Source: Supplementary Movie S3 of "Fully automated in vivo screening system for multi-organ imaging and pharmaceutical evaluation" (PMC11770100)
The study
The authors build an automated microfluidic system (AISS) that loads single living zebrafish larvae, encloses each in a droplet, can add a drug, and holds the larva in an observation channel for imaging, without anaesthetic or agarose. They use it to assess heart function, including under the antipsychotic sertindole.

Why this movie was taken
It is the example of recording heart activity in the system. It shows one larva held in a channel of the chip, in a single grey-scale view that looks like transmitted light, with no fluorescent marker visible. Larvae in the drug experiments were 5-7 days old. The caption does not give this larva's strain, age or any drug treatment; wild type is likely but not stated. The printed clock runs from 1 to 10 sec. The camera rate for this movie is not stated. Scale bar 500 µm.

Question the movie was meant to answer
In a larva held in the channel without anaesthetic, can heart activity be seen and followed over time, and how do the heart and the rest of the body move?

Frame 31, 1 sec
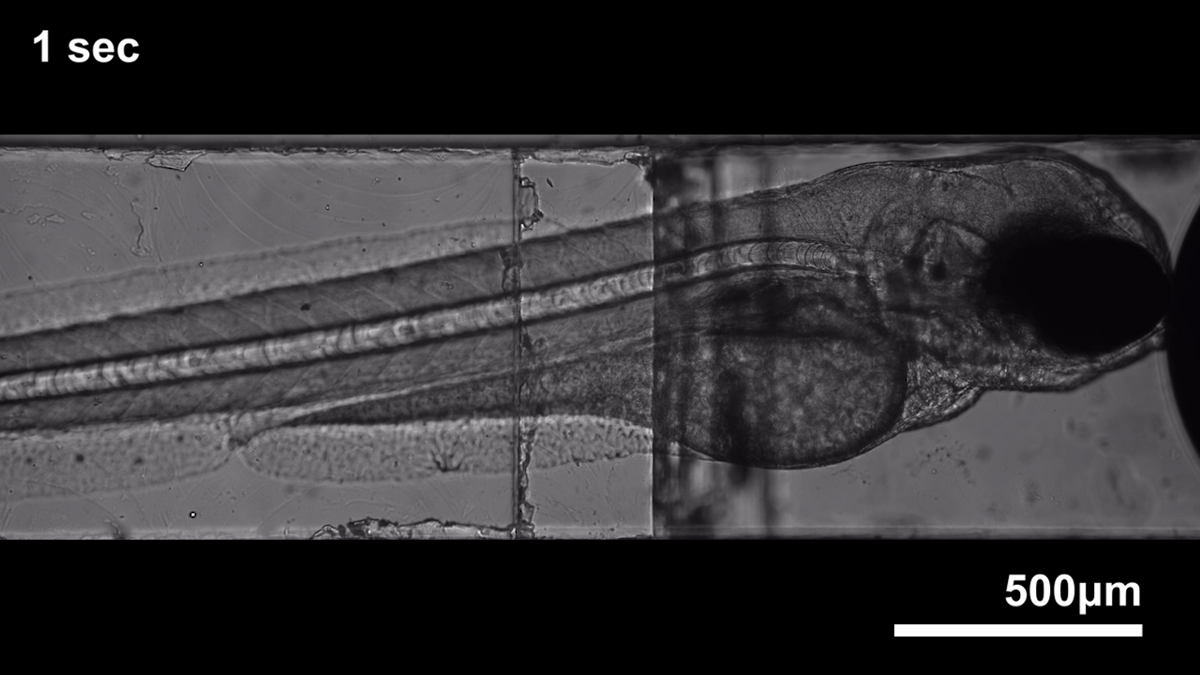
A living zebrafish larva lies on its side in the channel, and the experiment asks whether its heart can be followed while its brain and muscles remain free of anaesthetic. The heart sits ventrally in the small pericardial region between the yolk's front edge and the lower head. In zebrafish, pacemaker cells at the venous inlet trigger the atrium and then the ventricle, typically two to three times a second, driving blood to the gills, head and trunk. This beat is myogenic, whereas swimming requires spinal motor neurons to fire the trunk muscle, so the two kinds of movement can be told apart.

At this moment the trunk is straight, with no swimming bend. The notochord, packed with large vacuolated cells, stiffens the body between chevron-shaped muscle blocks, and the thin median fin fold is spread flat. The animal still carries a large granular yolk with a long extension, its nutrient store, so it is probably younger than the 5–7-day larvae of the drug tests. The pericardial region is compact, without obvious swelling from retained fluid. Dark bands crossing the yolk probably belong to the chip. One frame cannot show the beat, its rate or blood flow; those need later frames.

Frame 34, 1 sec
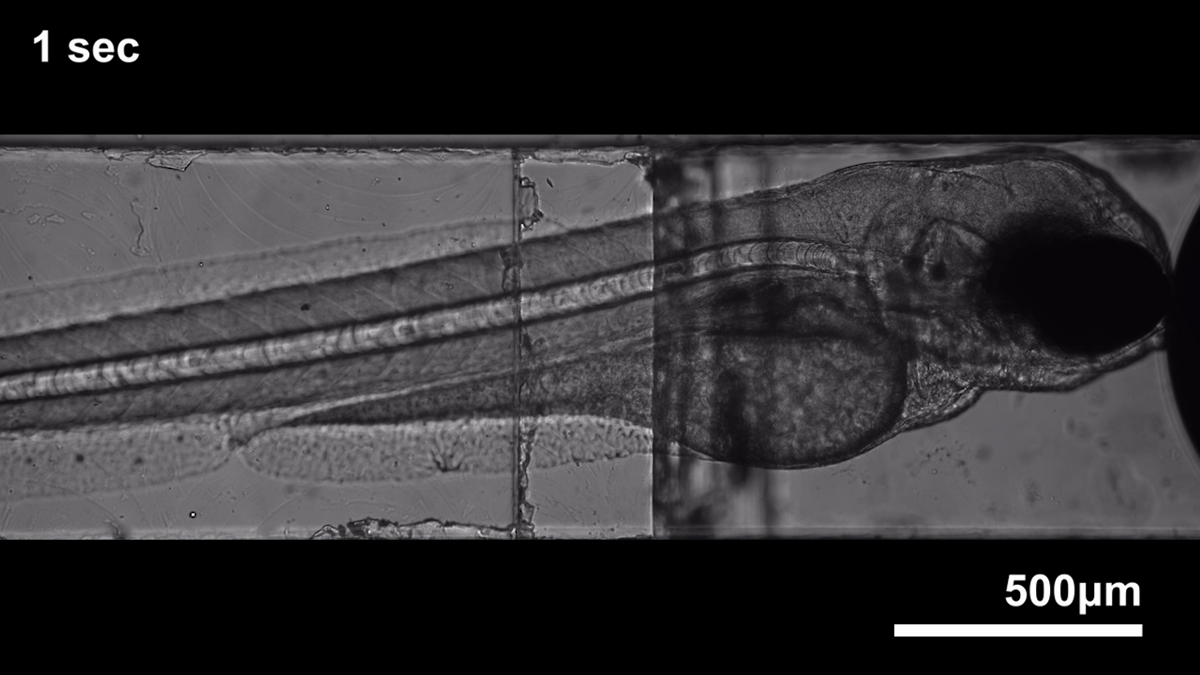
The heart is already driving blood round the body while the trunk lies still. Below the notochord, blood cells stream toward the tail in the dorsal aorta and back toward the head in the larger vein beneath it, and single cells cross the muscle blocks in the intersegmental vessels. The opposite directions in the two trunk vessels show a closed loop: heart to aorta, then back through the vein. Aortic cells are moving fast and blurred at first, then slow to separate, distinct cells travelling at roughly 0.4–0.5 mm/s if the clock is real time. That slowing is what the end of a ventricular ejection would produce, as the outflow valve closes and the elastic artery runs down.

In front of the yolk the fine speckle of the heart region rearranges, but the pericardial outline hardly changes over this tenth of a second, a fraction of a beat.

The muscle blocks, notochord, fin fold and vent hold their places. Zebrafish tail beats take only tens of milliseconds and would have displaced the trunk, so the spinal motor circuits are probably silent, which is normal between bouts and needs no anaesthetic.

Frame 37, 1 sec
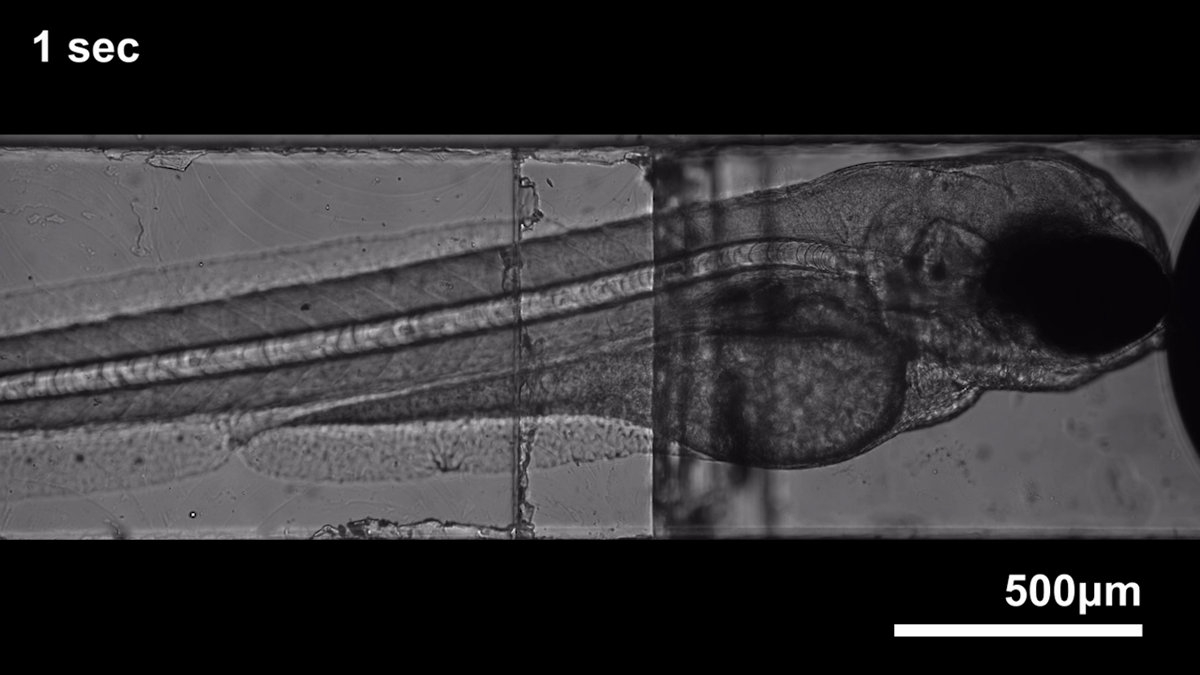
The heart now changes state quickly while the swimming muscles stay quiet. Just in front of the yolk, the dense speckle that filled the pericardial region gives way within about a thirtieth of a second to a smoother, streaked texture, and a curved wall near the yolk becomes clearer. The neighbouring yolk edge, notochord and ear hold their positions, so this is not the whole body sliding or twitching. Sharp speckle is probably blood cells moving slowly inside a chamber; its sudden loss would fit those cells being pushed on, or a muscle wall moving into their place.

By the end of this tenth of a second the ventral pericardial wall has started to move outward by one to two micrometres. Aortic blood keeps drifting tailward at its slower pace, so the ventricle is probably not ejecting. Together this fits a filling phase before ejection, with the atrium perhaps contracting, but the chamber outlines overlap too much to assign each patch. Blood in the vein keeps moving headward, so the heart is being refilled while the skeletal muscles rest, as a myogenic beat allows.

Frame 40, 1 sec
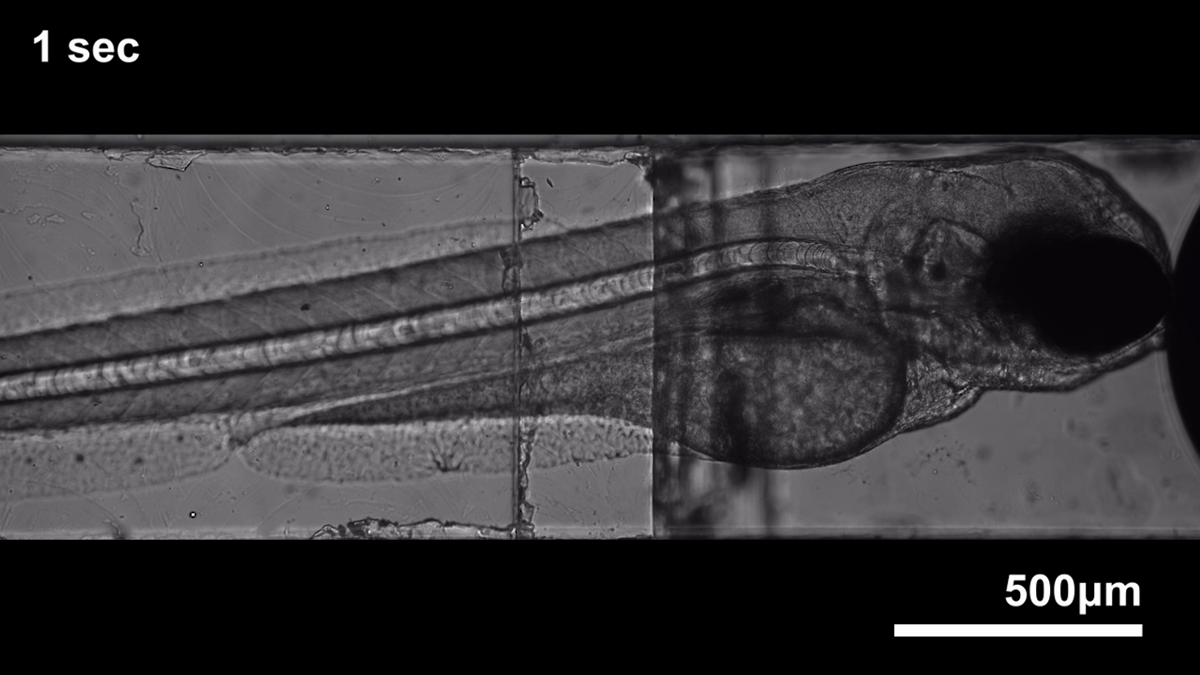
The heart passes from its fullest state into the start of ejection while the rest of the larva stays at rest. The ventral pericardial wall bulges outward to a peak, about three micrometres beyond its resting line, and then begins to fall back. In the same moment streaks near the yolk break up into speckle, and a darker wedge opens toward the head. In the trunk, aortic cells that had been drifting tailward as distinct dots begin to blur as they speed up. An outward bulge followed at once by faster aortic flow is what a filled ventricle starting to contract would produce.

Underneath, heart muscle cells coupled through gap junctions probably shorten together, raise pressure, and open the outflow valve; the movie reports the blood acceleration, not the pressure or the valve. The darker wedge may be fluid-filled space exposed as a chamber wall pulls back, but that is a guess. The neighbouring yolk granules, notochord and ear stones hold their places, so neither a body twitch nor a drift of the larva explains the change.

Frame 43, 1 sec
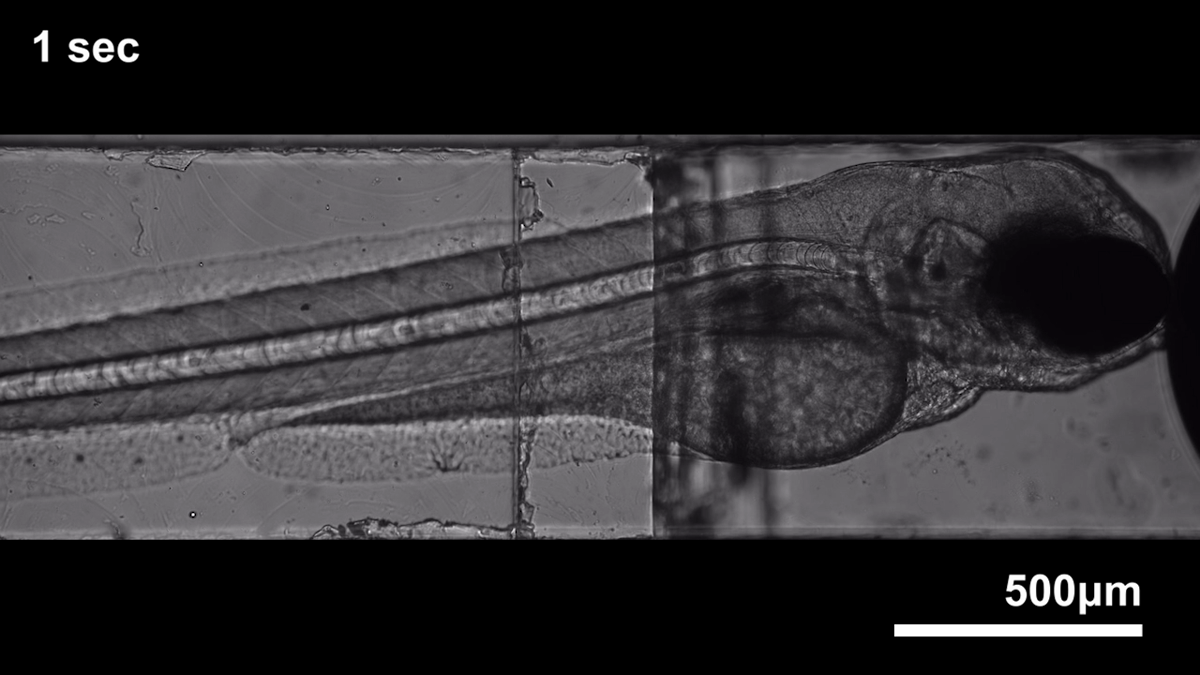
The ventricle is ejecting, and its stroke can be seen downstream. Blood cells in the dorsal aorta, distinct dots moments ago, smear into streaks as they surge toward the tail, while cells in the vein beneath keep returning toward the head with little change. Since the ventricle feeds the aorta, this surge marks its emptying even though its outline is hard to trace. The ventral pericardial wall sinks back over the same frames, as expected when blood leaves the sac.

In front of the yolk the dense speckle returns and the oblique dark boundary sharpens. The heart region now closely resembles its appearance at the start of the recording, so one full cycle has taken about 0.4 seconds by the printed clock, near the two to three beats per second usual for larvae.

Calcium entering and released inside heart muscle cells drives this shortening, and its removal lets the wall relax and refill. The returning speckle next to the yolk may be blood refilling the atrium while the ventricle empties, but the chambers overlap too much to be sure. Yolk, notochord and ear stones hold their places.

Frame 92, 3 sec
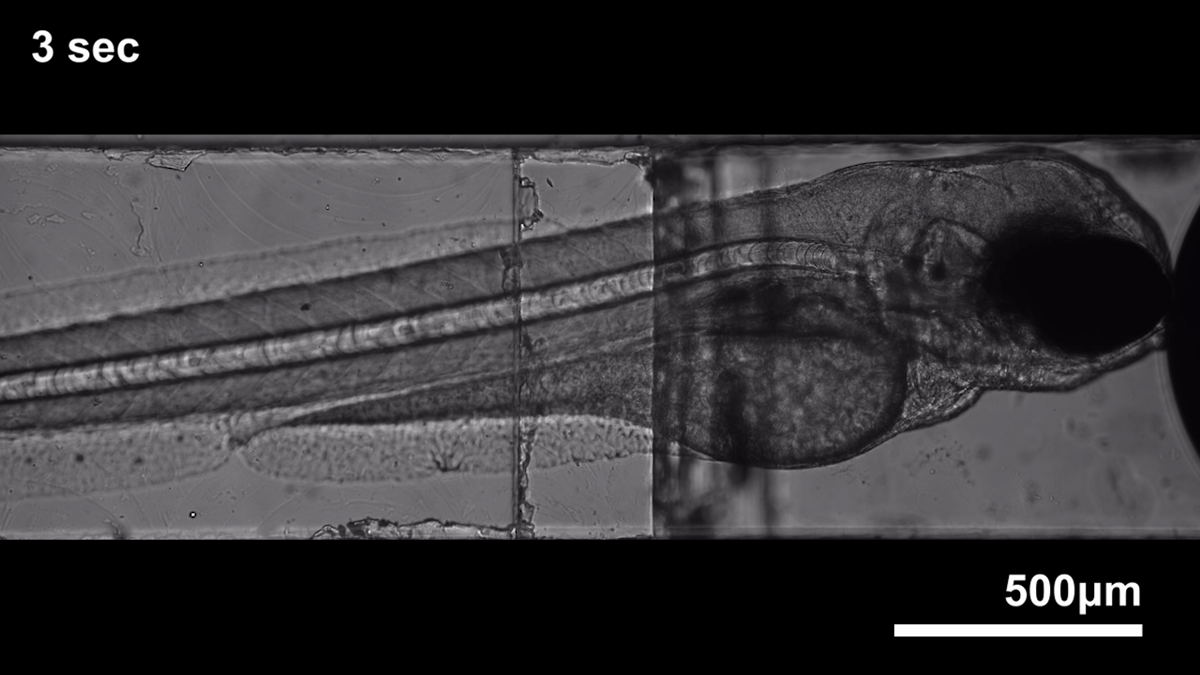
The heart is beating repeatedly and moving blood with each beat while the larva rests. Four more cycles pass, each 0.36–0.41 seconds by the printed clock, or about 2.5 beats per second if that clock is real time. In every cycle the pericardial texture goes from sparse curved streaks through a shifting oblique boundary to dense speckle, the ventral wall bulges by about three micrometres and falls back, and a surge of blood then runs down the aorta.

The order is informative: the bulge comes just before the surge, as expected if the ventricle fills and then ejects. Between surges aortic blood slows to a few tenths of a millimetre per second but keeps going tailward, probably because the stretched artery recoils and the outflow valve prevents backflow. The vein flows headward much more steadily, because the capillary and venous bed smooths the pulse. Each cycle probably reflects a pacemaker-triggered wave of calcium entry, then relaxation and refilling; the chamber outlines still overlap.

The pericardial outline stays compact, so there is no sign of fluid building up. The trunk, notochord and ear do not move at any point in the interval, so no swimming bout occurs.

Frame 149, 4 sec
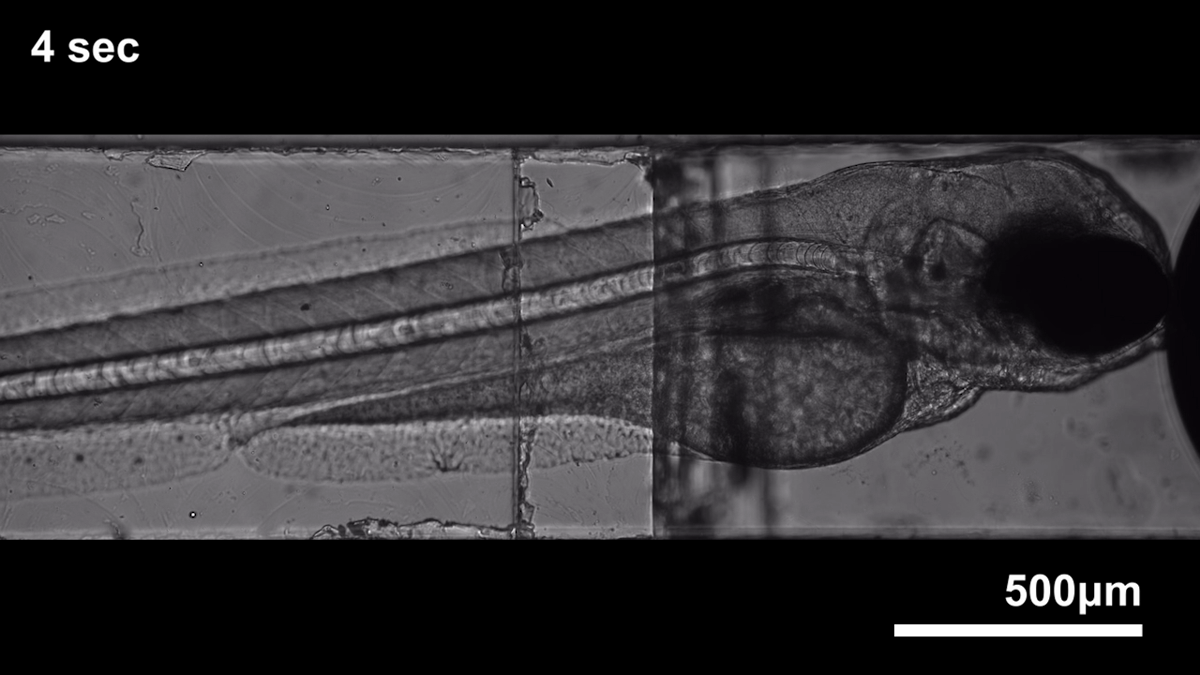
The heart keeps beating and the circulation keeps running while the swimming muscles rest. Five more cycles follow, 0.37–0.44 seconds apart, with no arrest or skipped beat, and each is matched by one surge in the dorsal aorta. In front of the yolk the pericardial region again passes from coarse, curved streaks to finer, denser speckle. Pacemaker cells at the venous inlet therefore probably keep recovering and firing, and the heart muscle keeps clearing calcium quickly enough to relax and refill. The intervals are not identical; spacing varies by a few hundredths of a second from beat to beat.

Blood cells continue tailward in the aorta, headward in the vein, and through fine vessels between the muscle blocks and in the brain, so the beat is delivering blood to the tissues. How much the larva depends on this for oxygen is a separate matter: in zebrafish this small, other work shows that oxygen diffusing into the body can substitute for a working pump (PMC7844309).

The larva's overall state has not changed: the pericardial outline is still compact, and the yolk front, ear stones, notochord and trunk hold their places.

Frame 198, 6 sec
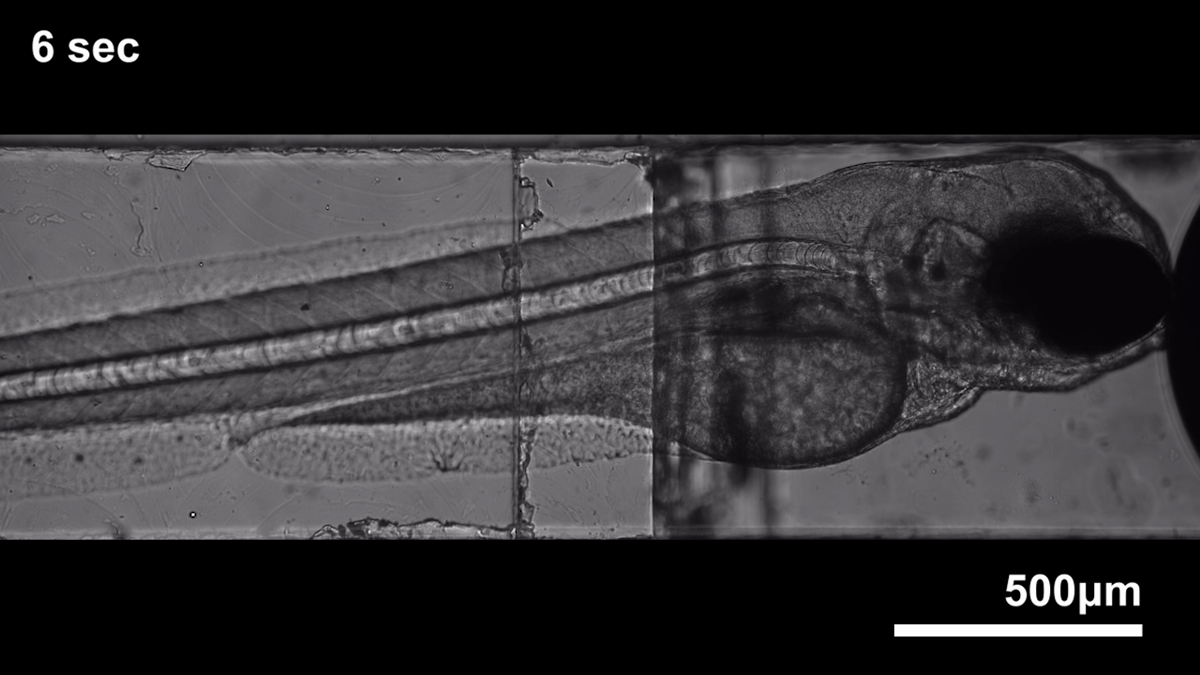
The heart keeps cycling and the larva's resting state has not visibly changed. Four more beats follow at 0.38–0.42 seconds, each with its surge of tailward blood in the dorsal aorta. In front of the yolk the texture passes through dense speckle, coarser streaks with an oblique boundary, and back toward dense speckle, as before. The heart muscle is therefore probably recovering its excitability between beats: potassium channels repolarise the cells while calcium is cleared, readying them for the next pacemaker signal.

Sertindole is known from other work to block one of these channels, hERG. In zebrafish larvae, hERG blockers slow the heart and, at higher doses, make the ventricle follow only every second atrial beat (PMC7844309). Such a block would remove alternate aortic surges. Here every heart-region cycle has its own surge, so no ventricular beat is dropped in this interval. This does not say whether the larva was treated, which is not stated.

The compact pericardial outline gives no hint of fluid building up. The notochord, ear stones and yolk front hold their places throughout, so the trunk muscles neither stay contracted nor fire a brief bout.

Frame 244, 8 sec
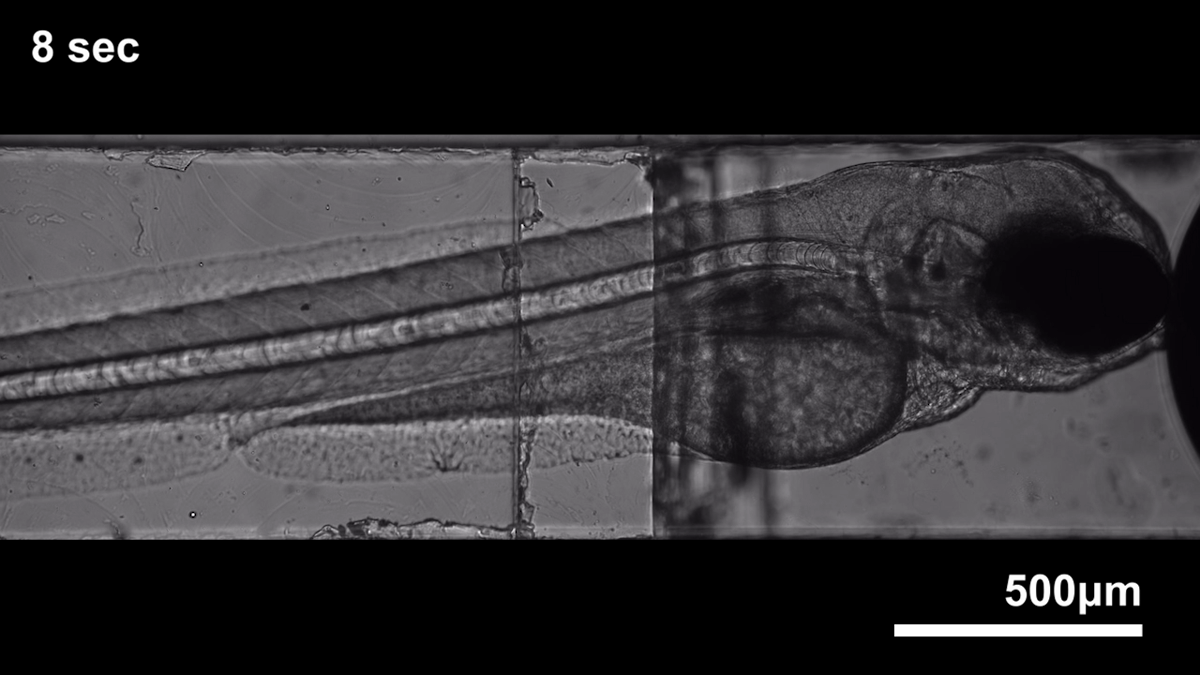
The heart is still cycling and the larva's state has not visibly changed. In front of the yolk, the pericardial texture passes from dense bright speckle to coarser streaks with darker gaps, then back toward dense speckle. Four beats follow, with intervals between 0.37 and 0.44 seconds by the printed clock, close to the two to three beats per second usual for larvae, provided the clock is real time. The spacing shortens slightly across them, a small beat-to-beat change that the aortic surges share, so it belongs to the heart.

That pace suggests that the pacemaker is not strongly suppressed. Tricaine, the usual anaesthetic, is thought to block voltage-gated sodium channels (PMC8996001) and causes dose-dependent slowing of the zebrafish heart and weaker contraction (PMC13604212), so leaving it out should keep the rhythm nearer its natural state. The notochord, ear stones and yolk front stay in place, so the heart moves without trunk contraction. Blood still runs tailward in pulses in the aorta and more steadily headward in the vein, so output and return both continue. The pericardial outline remains compact, although the chambers overlap too much to trace each one.

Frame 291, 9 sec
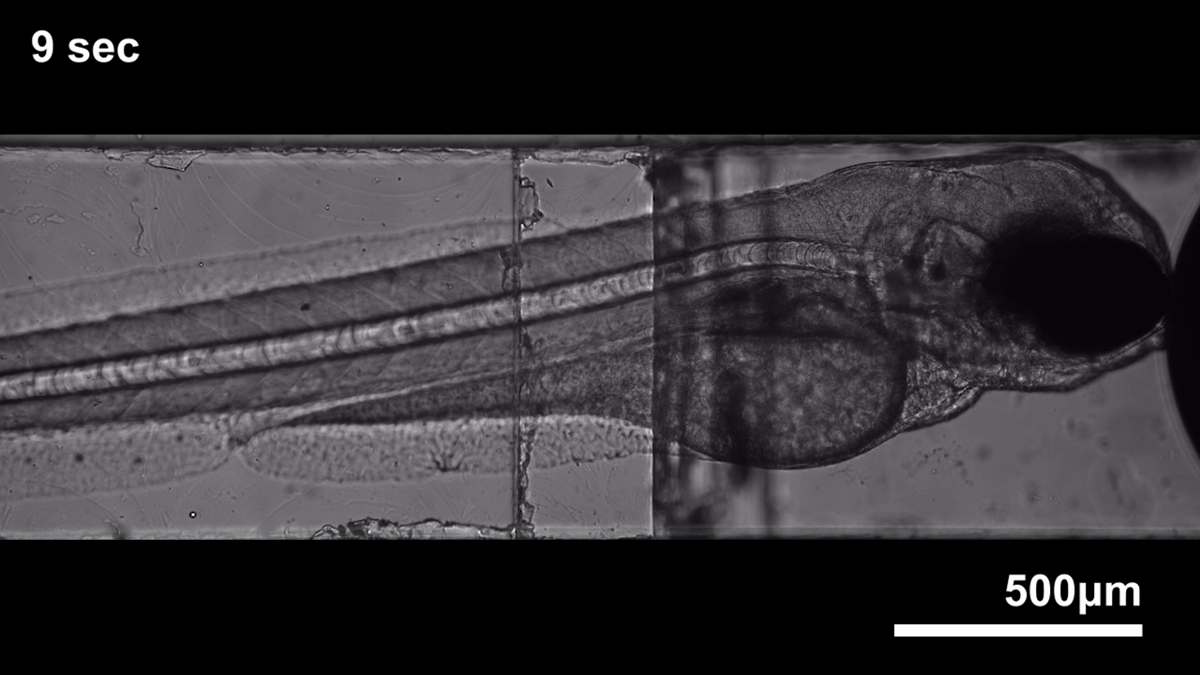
The heart is still beating at much the same pace, and the larva's overall state has not visibly changed. In front of the yolk, the pericardial texture passes from sparse streaks with an oblique boundary to dense speckle, then back to sparse, coarse streaks. Four beats take 0.39–0.42 seconds each by the printed clock, so the pacemaker's rate shows no clear drift.

The switch into dense speckle is quick and that state then persists briefly. It coincides with the surge of blood down the dorsal aorta and the sinking of the ventral wall, so it belongs to ventricular ejection and the moments after it. The speckle next to the yolk may be blood cells collecting in the atrium while the ventricle empties, though the overlapping chambers leave this a guess. Each of these beats still has one aortic surge, so conduction to the ventricle is not failing.

The compact pericardial outline and the unmoved yolk front, ear and notochord give no sign of swelling or trunk contraction. The larva is probably resting between swimming bouts while its myogenic heart works on, which is what makes recording without anaesthetic feasible here.

